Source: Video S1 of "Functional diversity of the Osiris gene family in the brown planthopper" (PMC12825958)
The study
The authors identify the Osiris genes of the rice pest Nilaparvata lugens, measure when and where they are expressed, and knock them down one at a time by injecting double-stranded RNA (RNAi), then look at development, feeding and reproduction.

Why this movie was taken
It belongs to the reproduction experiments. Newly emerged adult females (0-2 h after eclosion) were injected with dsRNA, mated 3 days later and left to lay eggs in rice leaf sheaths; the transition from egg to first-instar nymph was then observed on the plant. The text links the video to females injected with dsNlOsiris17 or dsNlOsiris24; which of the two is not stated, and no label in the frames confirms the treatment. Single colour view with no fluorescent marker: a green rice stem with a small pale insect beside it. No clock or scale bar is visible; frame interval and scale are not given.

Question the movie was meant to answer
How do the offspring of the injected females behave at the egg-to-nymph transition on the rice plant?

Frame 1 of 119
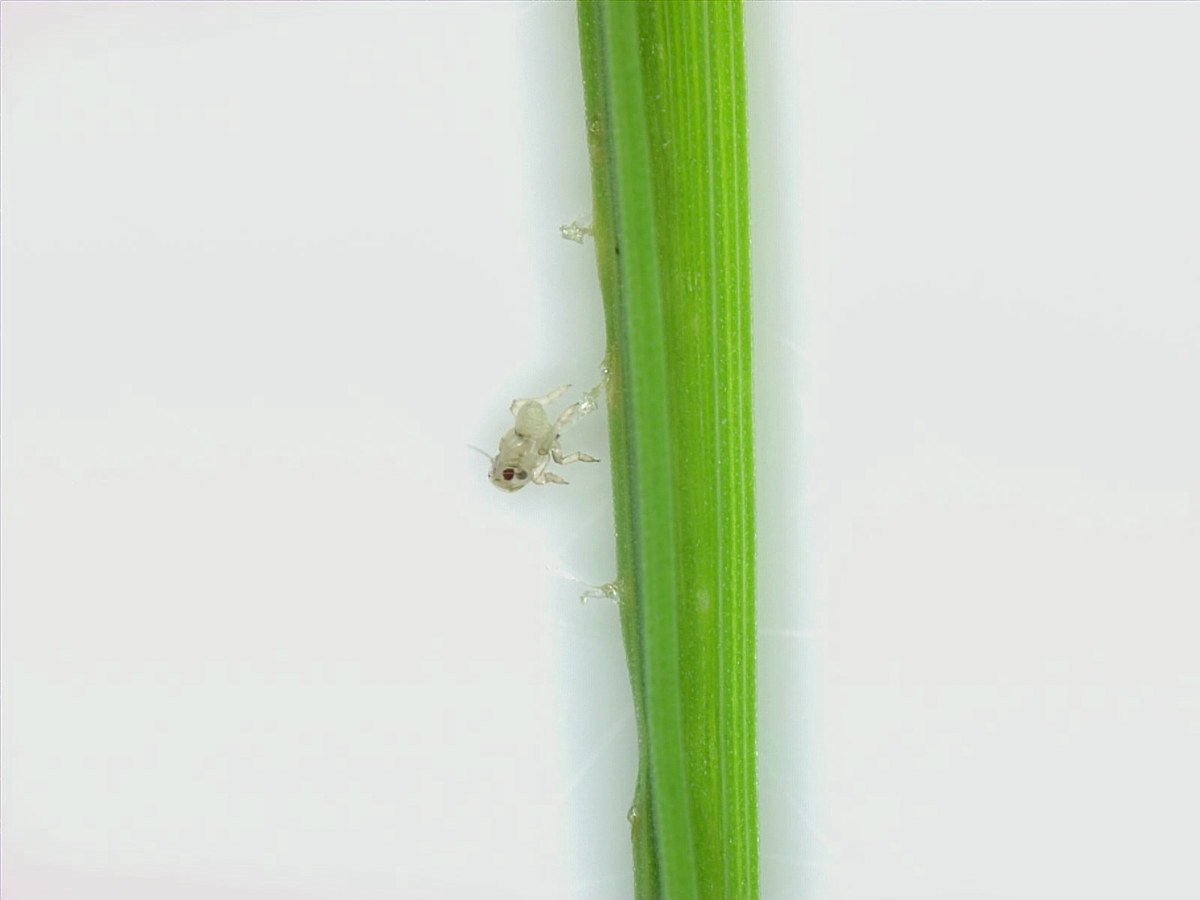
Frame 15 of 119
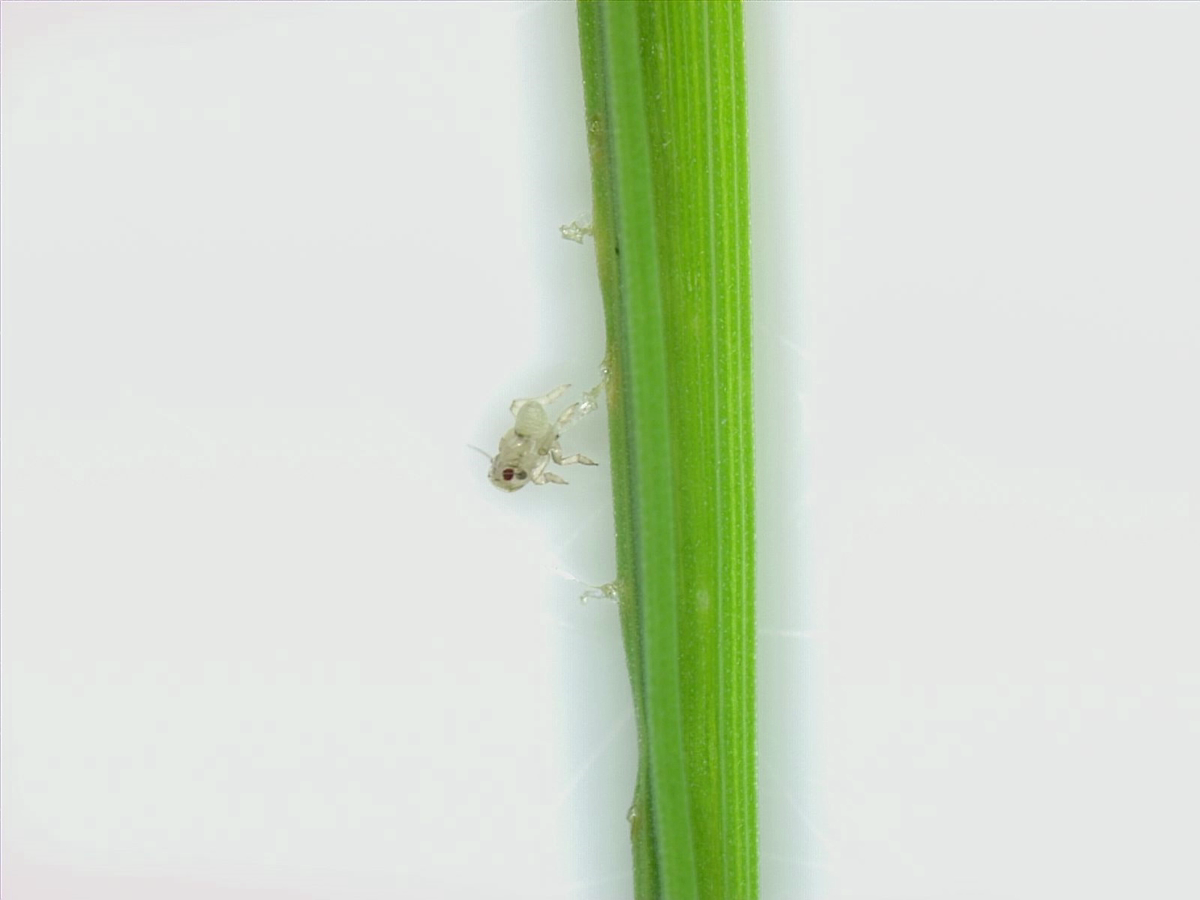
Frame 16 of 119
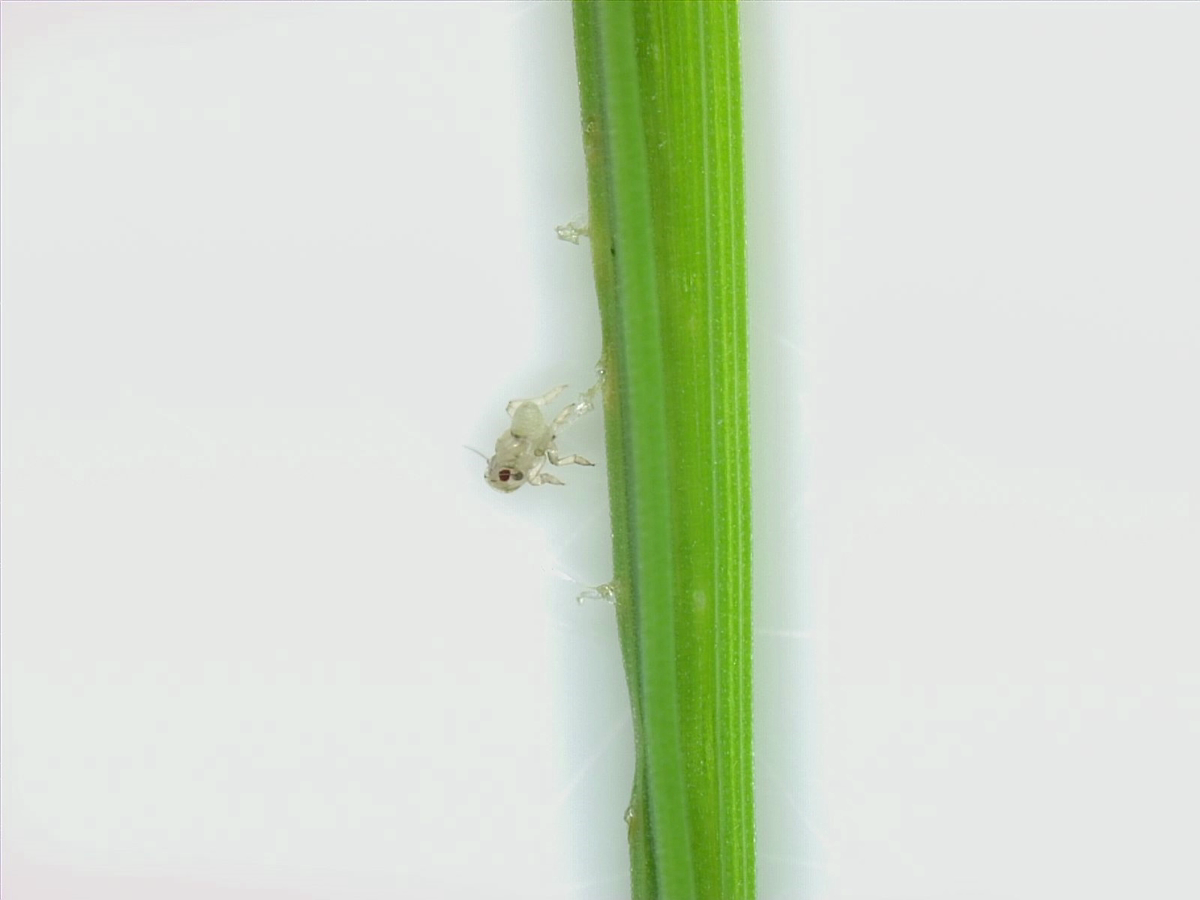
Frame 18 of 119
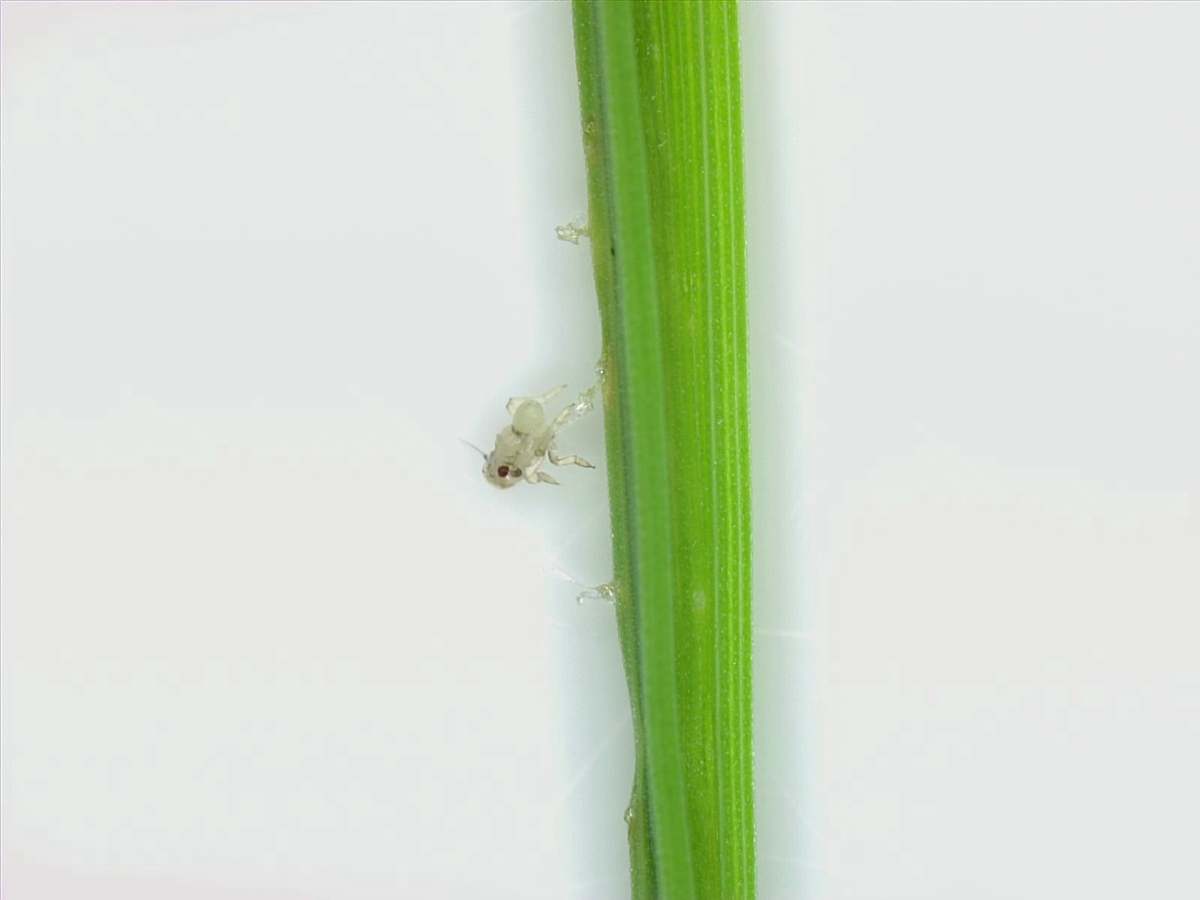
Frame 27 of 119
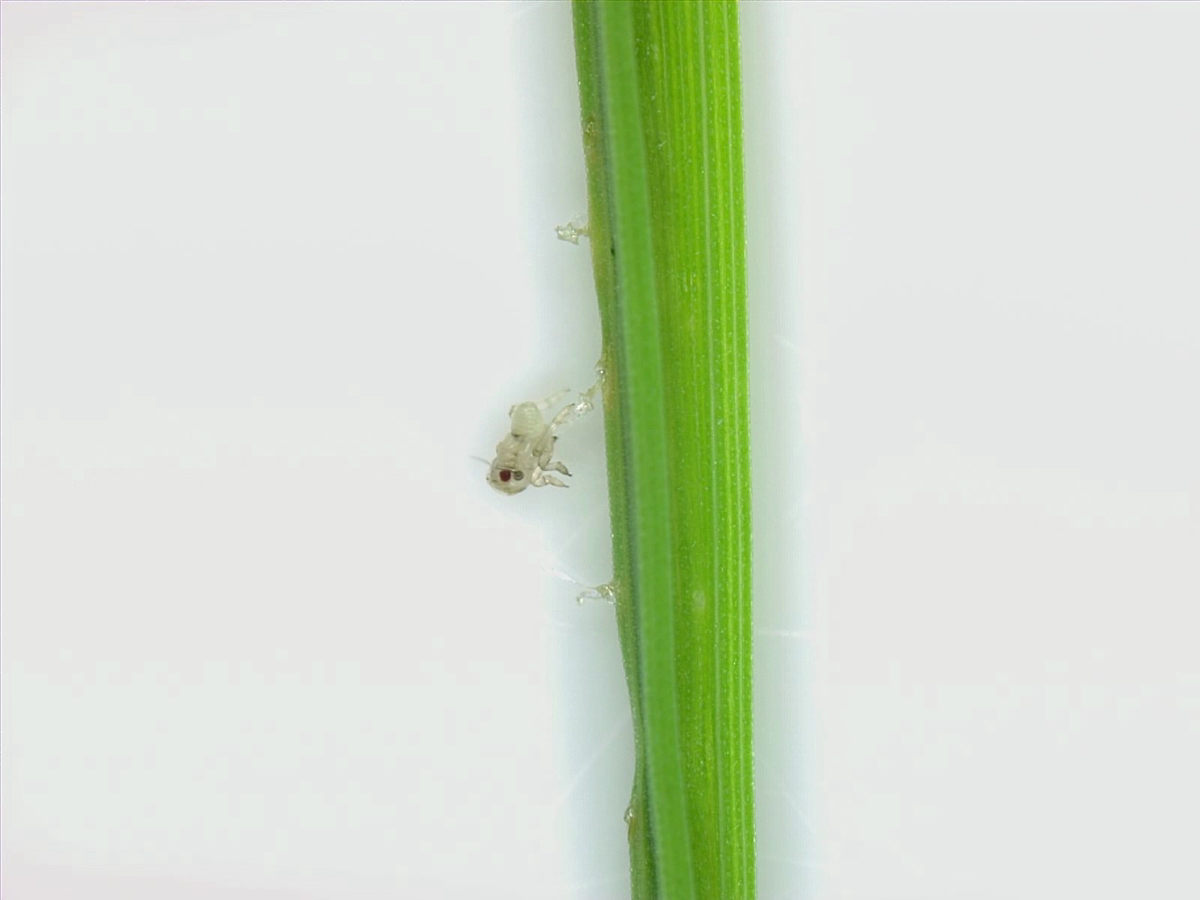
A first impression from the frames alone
A live, moving first-instar nymph stays attached to its hatching remnant through every bout of effort. Frames: head, eyes, antenna, legs and abdomen are already exposed at frame 1. The nymph moves in separate bouts (about 14-27, 42-60, 95-101), yet the body never leaves the remnant and no leg reaches the sheath. Established knowledge: a hatching hemipteran sheds an embryonic cuticle at the exit and then walks away. Inference: the hold-up is in the last shedding step rather than in egg exit or general motor ability. That would place a maternal Osiris effect, if there is one, in separation of embryonic cuticle from the new cuticle. The treatment is unconfirmed and there is no time scale, so a normal slow release could look the same.

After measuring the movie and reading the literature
Live hatchling stays tethered to its hatching remnant
One newly hatched planthopper, already out of the egg and able to move, hangs from the clear debris at its exit from the rice stem and does not get free in this clip, which is the stuck-hatchling defect the source paper itself reports.

What cannot be tested comes first. The paper has one movie, with one nymph, no clock, no label and no control, so neither the time to release nor the cause can be measured. Everything below concerns 1 of 1 nymphs.

A brown planthopper hatching from a rice sheath must leave the egg and then slip off a thin embryonic skin. Here the first step is over at frame 1: head, eye, antenna, legs and abdomen are in the open, and the insect hangs beside the stem from a clear crumpled remnant at the exit. It is still there at frame 119.

The observation holds. Frame 16 is a 4 px jolt of the whole scene. With that removed, real bouts remain at frames 18-28, 30-38, 40-46 and 56-60, then weak twitches at 96-101, with a still period at 61-95. Other debris does not move. The body turns about 9 degrees around a point near the remnant, and the nearest leg stays about 10 px from the sheath. A film joins the ventral side to the remnant. A tether is the best account.

One of my own measurements failed a check. I had taken the constant distance between a dark ventral tip and the remnant as a sign of the attachment point. The eye keeps its distance just as well (1.9 against 2.2 px), so the attachment point is unknown.

The interpretation is partly supported. Egg exit and basic movement are intact, as the reader said. That the remnant is embryonic cuticle is likely by comparison with Lygus and cicada but untested. Failed separation of two cuticle layers cannot be told from a nymph too weak or too soft to pull free. A slow normal release is not excluded, and the 2-4 empty remnants on the same stem count against any claim that every nymph there stays attached.

The source paper already reports the phenotype. It says that nymphs after dsNlOsiris17 or dsNlOsiris24 'stuck to the rice stems and could not leave' and cites this video. Fig. 5B shows rows of them and Fig. 6 draws one held by a torn sac. The nearest independent result is locust chitinase knockdown, which impairs pronymphal-cuticle breakdown and hatching. What is left as new is the bout timing and a name for the remnant that remains an inference. Timed films of control and knockdown egg rows would settle the matter.

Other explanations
1) Normal slow release, filmed before the nymph walked off: about 0.3. For: no clock, control or end point; 2-4 empty remnants on the same stem, whose nymphs walked off or died and fell. Against: the authors' statement and Fig. 5B rows; bouts weaken from 8.3 x to 2-2.5 x baseline, though a resting nymph could do the same.
2) Tethered, but because the nymph is too weak or its cuticle too soft to pull free, not because the layers fail to part: about 0.3. For: Drosophila Osi17 loss gives wing-expansion defects, attributed to weak cuticle; soft ovipositors after dsNlOsiris17. Against: legs and antenna move.
3) Drying plant sap or handling glue: about 0.1. For: brown staining at the exit. Against: no droplet seen on the insect.
4) Passive movement from the jolt: rejected for frames 18 on; debris is still while the nymph moves.
Rivals 1-3 overlap with one another and need not sum to one.

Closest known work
Nearest: PMC12825958 (opened, source), same phenotype, same film; left as new is only the timing of bouts and the inferred name of the remnant. PMC9775170 (opened): locust LmCht5-1/5-2 RNAi impairs pronymphal-cuticle degradation; 83.3% and 78.3% of embryos delayed or blocked at hatching; same step in principle, different gene and species, not a live nymph hanging outside. PMC3471803 (opened): Lygus sheds the second embryonic cuticle at hatch and leaves it in the egg; normal, no knockdown. PMC8117633 (opened): cicada pronymph wears the embryonic cuticle at hatching; cites Rakitov 2018 on leafhopper pronymphs, not opened. PMC11151929 (opened): Drosophila Osi6, 7, 17, 20, 24 knockouts lethal; Osi17 loss gives eclosion and wing-expansion defects. PMC8670961 (opened): maternal NlML1 RNAi lowers hatching to 40-47%; no tethered nymphs in passages read. PMC9916611, PMC9531499 (opened): parental RNAi in the planthopper; no tethering in passages read. PMC7349211 (opened): flatid hatching times; nothing on tethering in passages read.

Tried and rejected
Single-site tether from constant distance of the dark tip: I tested it with other body points and five alternative anchors, and it is not specific; withdrawn as evidence. Near hind leg held in the remnant, as in Fig. 6: its claw draws away by about 3-5 px, so that leg seems free, but the film overlaps it early on. Abdomen tip held: it points clear of the remnant in all frames viewed. First claw tracker, captured by background or remnant: used only where the overlay sat on the claw. Frame 16 as a bout: whole-scene shift. Frozen file: far background is exactly 0.00 (saturation or compression), but stem and debris keep frame noise.

